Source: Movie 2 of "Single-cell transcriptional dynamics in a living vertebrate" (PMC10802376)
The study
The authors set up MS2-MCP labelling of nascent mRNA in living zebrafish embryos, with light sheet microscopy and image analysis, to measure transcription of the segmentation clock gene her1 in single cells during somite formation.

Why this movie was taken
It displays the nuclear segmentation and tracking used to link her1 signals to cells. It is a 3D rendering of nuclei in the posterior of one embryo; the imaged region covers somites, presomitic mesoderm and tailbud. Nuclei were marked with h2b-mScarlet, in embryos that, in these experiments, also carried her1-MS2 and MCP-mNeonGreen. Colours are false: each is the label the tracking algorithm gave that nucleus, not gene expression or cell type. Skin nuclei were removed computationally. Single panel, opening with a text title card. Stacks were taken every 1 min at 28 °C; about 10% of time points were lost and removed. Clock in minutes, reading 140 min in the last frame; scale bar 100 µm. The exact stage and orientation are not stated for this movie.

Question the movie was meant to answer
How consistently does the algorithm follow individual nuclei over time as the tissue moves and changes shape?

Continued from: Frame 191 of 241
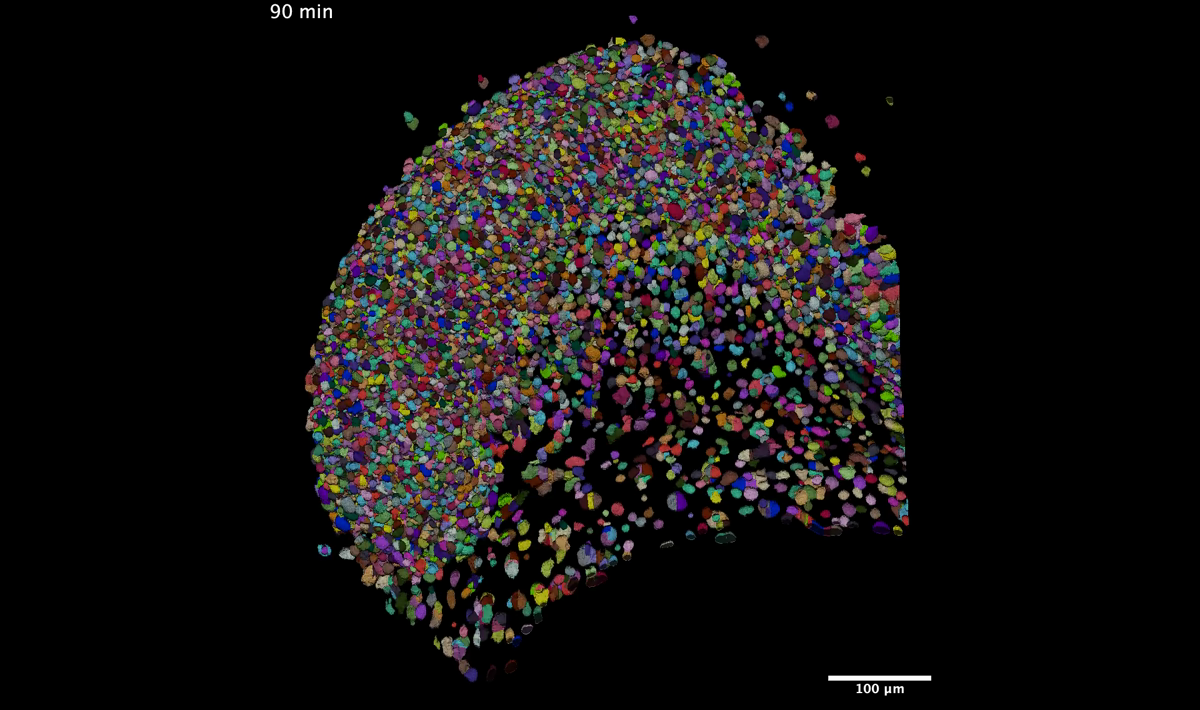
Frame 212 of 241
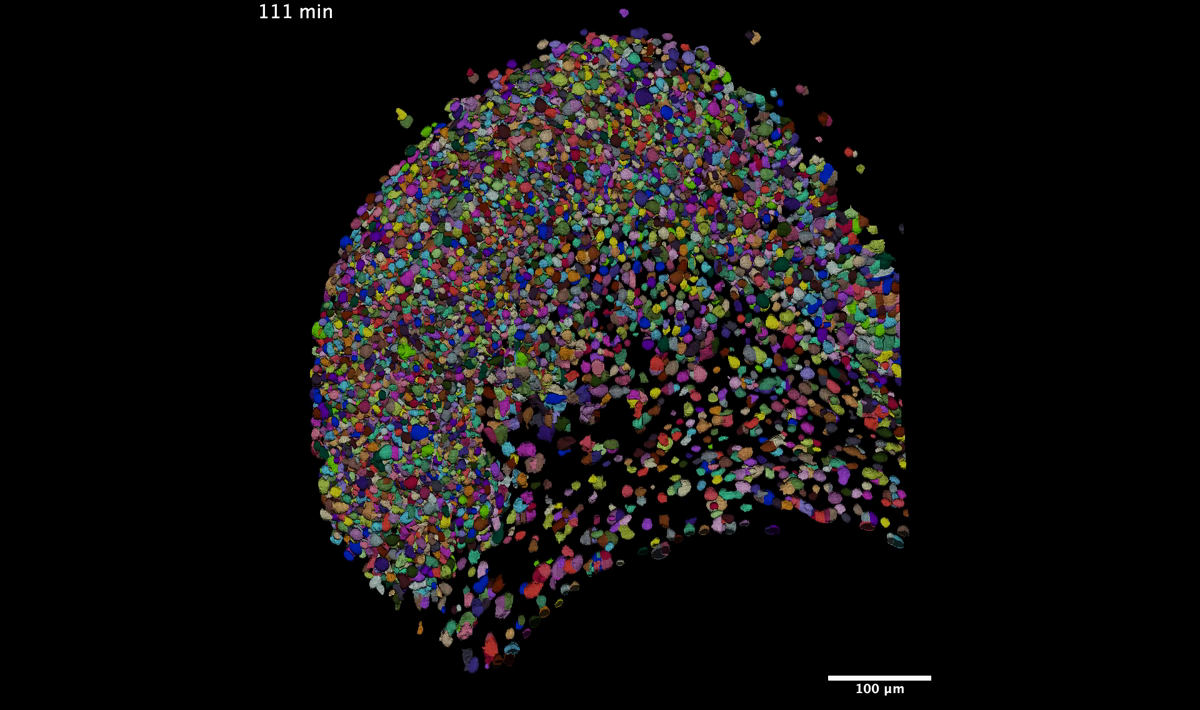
The tailbud now begins to extend beyond its former end. Its dense tip advances roughly 10-25 µm along the yolk over 21 min, into the region held by sparse trailing cells. The cells behind this are visibly on the move: packed nuclei along the outer side of the tailbud stream about 25 µm toward the tip, while those in its core shift less than 10 µm. Isolated outer cells move only about 10 µm, around half their earlier pace, so drift does not explain it. Posterior flow of dorsal cells, which in other work supplies the progenitor zone and sets the speed of elongation (PMC11845790), is the likely driver, though trailing cells packing into the tip or a turn in depth could contribute.

The space along the tailbud's inner edge widens steadily, its yolk-side border becoming a band of cells following the yolk. This probably reflects the tail lifting away from the yolk, but what fills the space cannot be seen with a nuclear marker. Oversized, irregular objects collect on its tailbud rim from about 100 min, probably merged nuclei, so that edge is poorly resolved. Large nuclei with striped labels also appear over the tailbud surface, probably skin nuclei that escaped removal.

Several outer nuclei keep their labels, but one changes repeatedly and a close pair is relabelled between 108 and 111 min. Slow motion and isolation therefore do not guarantee continuous tracks.

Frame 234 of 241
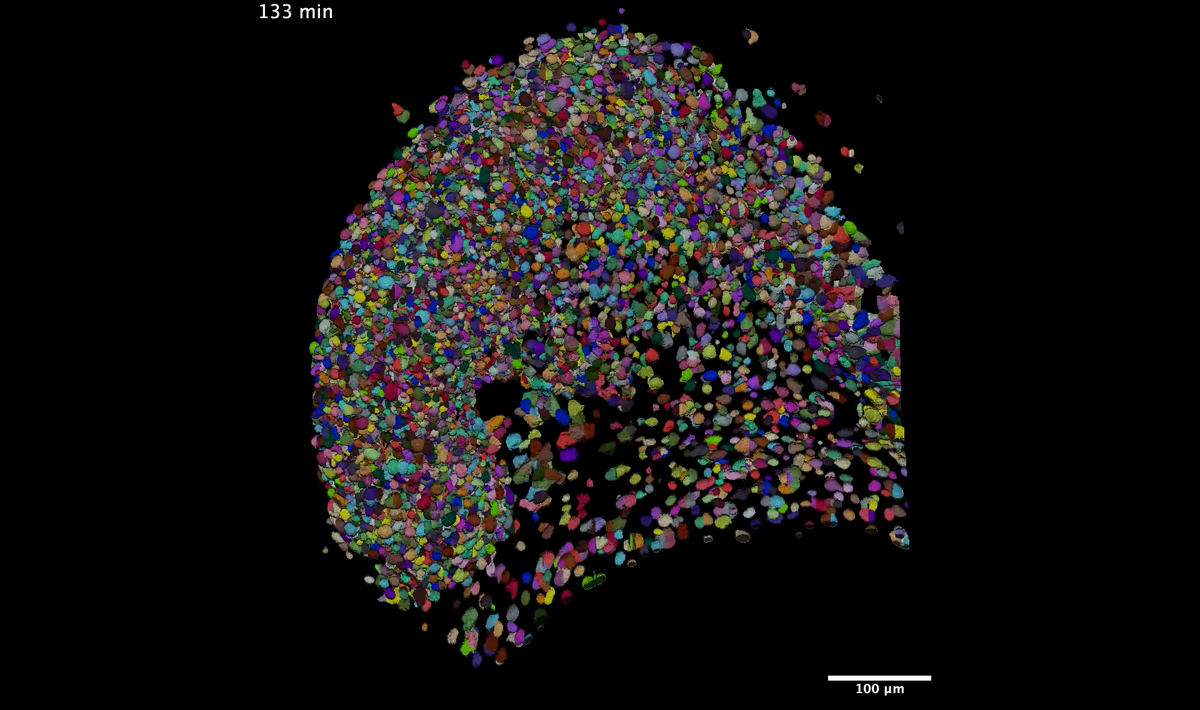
The tailbud reshapes more than it extends in this interval. Outer-side cells still stream about 15 µm toward the tip, more slowly than before, while the tip gains only a few µm and the inner border bulges roughly 20-30 µm into the sparse zone. Cells rounding the tip and packing on the inner side would do this, though I cannot follow individual nuclei around the tip. The isolated outer cells shift only about 2-6 µm in 22 min, so drift or in-plane rotation has nearly stopped and can no longer explain these changes. The earlier advance slows but is not reversed, so axis elongation remains a reasonable reading.

Where tailbud meets axial tissue, cells leave a separate rounded space about 40 µm wide, recognisable by 126 min and persisting. It is a real gap: the raw nuclear signal of the same embryo is dark in the same place and the dark area grows. Its size and place would suit Kupffer's vesicle, a fluid-filled organ that forms at the posterior end of the notochord (PMC9869157). However, companion views from the opposite side also show a nucleus-free opening there, so a gap between the lifting tail and the yolk is at least as likely without a lining or lumen marker.

Most nearly stationary outer cells keep their labels, though half of one pair is relabelled. Large objects beside the new space keep changing outline and label, so tracking there remains unreliable.

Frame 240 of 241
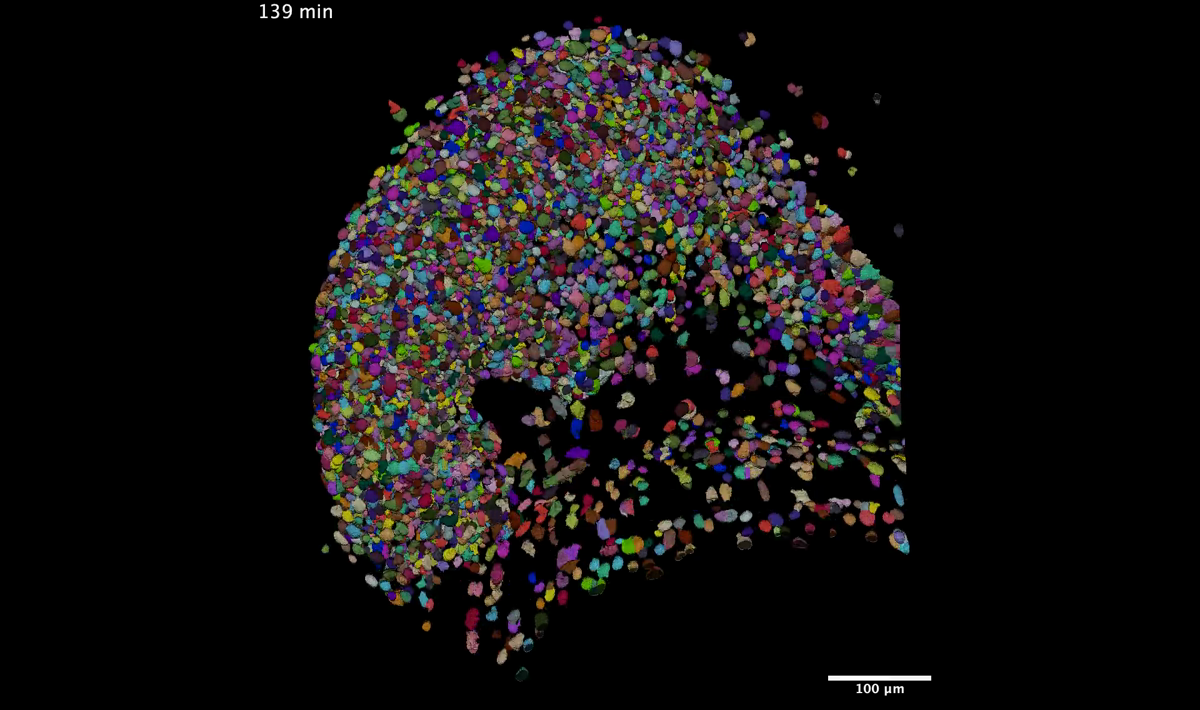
The posterior body holds its shape over these 6 min, and the sudden thinning beneath the axial tissue reflects nuclei lost from the tracked set, not cells leaving. Many yolk-side nuclei disappear between 137 and 139 min, while those remaining stay nearly in place instead of streaming toward a neighbouring tissue. In the raw nuclear signal of the same embryo the yolk-side cells are still there, with no fall in number, so migration and death are ruled out as the cause. Missed detections, or filtering of short tracks near the end of the recording, are likely; the dense tissue looks more porous, and the tailbud tip seems to draw back, probably for the same reason.

The rounded space loses its yolk-side border as nuclei and an oversized object there disappear, and joins the wider gap. The cells on that side remain in the raw signal, so the space itself has not opened up; its outline in the tracked set has simply become incomplete, and this says nothing for or against Kupffer's vesicle.

Several surviving nuclei beside the gap keep their labels from 137 to 139 min, as do outer cells shifting up to about 6 µm. Identity is therefore steady for many survivors, but coverage is not: missing tracks would leave gaps in single-cell her1 histories.

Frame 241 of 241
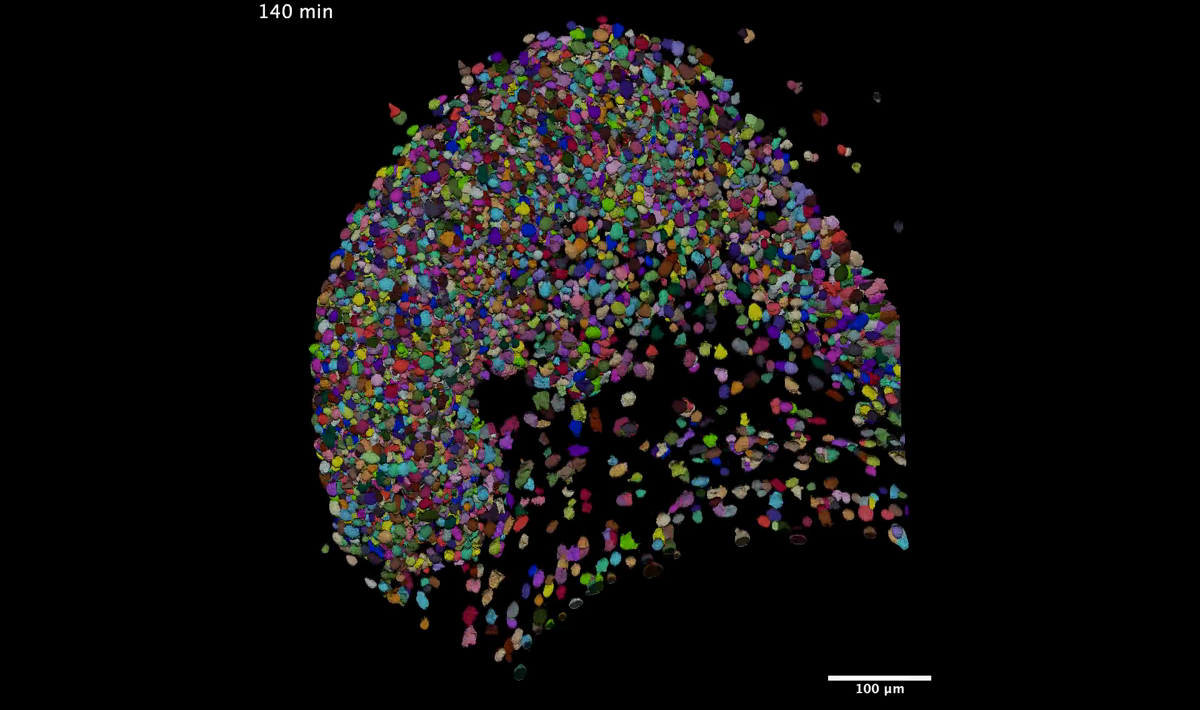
The posterior body keeps its form over this last minute, and the changes among the yolk-side cells are too abrupt to be cell behaviour. Several nuclei between the tailbud and the yolk vanish, while a close pair appears in formerly empty space beneath the axial tissue. With no parent nucleus visible there, division is unlikely; recovered detections fit better. Reappearance alongside loss also weakens my idea that end-of-track filtering explains the thinning, since frame-to-frame detection failure would produce both.

Survivors beside the gap, including a small cluster below the axial tissue, keep their labels and shift only 1-3 µm, as do most isolated outer cells. A two-label object near the yolk becomes a single label without moving, so its boundary was probably a segmentation split. In the tailbud and the yolk-side layer, only about half of the exposed nuclei carry their label colour over this minute, against roughly four in five earlier; axial and trunk tissue lose much less.

Overall, tracking is consistent from minute to minute in crowded axial tissue and tailbud as well as for isolated cells, and poor for giant or merged yolk-edge objects and in these last minutes. It remains untested for nuclei buried below the surface and through division.

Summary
Zebrafish tailbud progenitors supply the PSM, whose anterior end forms somites. From other work, each PSM cell carries a delayed Her1/Her7 feedback clock that Delta-Notch signalling couples between neighbours. Cells oscillate while moving, so her1 histories depend on tracking each nucleus. This movie shows only nuclei and their track labels, not the clock.

From 0 to 133 min, cells on the outer, presumably dorsal, side of the tailbud streamed toward its tip at roughly 1 µm/min past a slower core, slowing near the end. Axial tissue shifted outward and tailward, and isolated outer cells moved at about 1-1.5 µm/min until about 65 min, then slowed. From about 46 min a nucleus-poor cleft opened beneath the tailbud and spread trunkward, while yolk-side cells became sparser. The tailbud tip advanced roughly 10-25 µm between 90 and 111 min, then little more; by 133 min the tailbud had broadened toward the cleft, beside a rounded space. Elongation by cell flow is the likeliest cause, since drift or an in-plane turn fits these motions poorly. Nuclear losses at 137-140 min were tracking failures: the raw nuclear signal keeps those cells. I could identify no somite border or division.

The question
The movie answers this largely for nuclei it exposes. In crowded axial tissue and tailbud, roughly 80-90% of exposed nuclei reappear a minute later, close by, with the same label colour, where chance gives about 5%. About 60-70% of axial and trunk nuclei, and 45-60% in the tailbud, can be followed without a break for 10 min; by 30 min this falls to about 20-35% and 10-30%. These are lower limits, because nuclei also become hidden. Isolated outer cells do well too: several keep their labels between 41 and 70 min (frames 142 and 171) while moving about 40 µm. Consistency is not complete. Close outer pairs are relabelled, giant yolk-edge nuclei split or merge, and at 139-140 min only about half of tailbud and yolk-side nuclei keep their colour. Nuclei below the surface and tracks through division cannot be checked, and colours repeat among labels, so this is not an error rate.

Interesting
1. Outer-side tailbud cells move tipward while the core lags, and axial and yolk-side cells move differently (70-79 min). In other work dorsal cells flow posteriorly, then turn ventrally toward the PSM (PMC11845790). I am fairly sure of the shear, less sure that it is this flow, because turning around the tip was not followed. Three-dimensional tracks with dorsal and mesodermal markers would test this.

2. A rounded space about 40 µm wide lies where tailbud meets axial tissue from about 126 min. It is real, since it is dark in the raw signal and visible from the opposite side. It could be Kupffer's vesicle, the ciliated left-right organ, but being open from both sides fits a gap between tail and yolk at least as well. Sox17 reporter cells, a lumen dye or cilia staining would decide.

3. Oversized objects recur along the yolk margin. The raw signal shows giant, lobed nuclei there, some 30-50 µm long, probably yolk syncytial, which the segmentation cuts or joins to neighbours. I am fairly sure of that for the persistent clumps. A yolk syncytial layer marker would confirm it, and DNA content would test polyploidy.

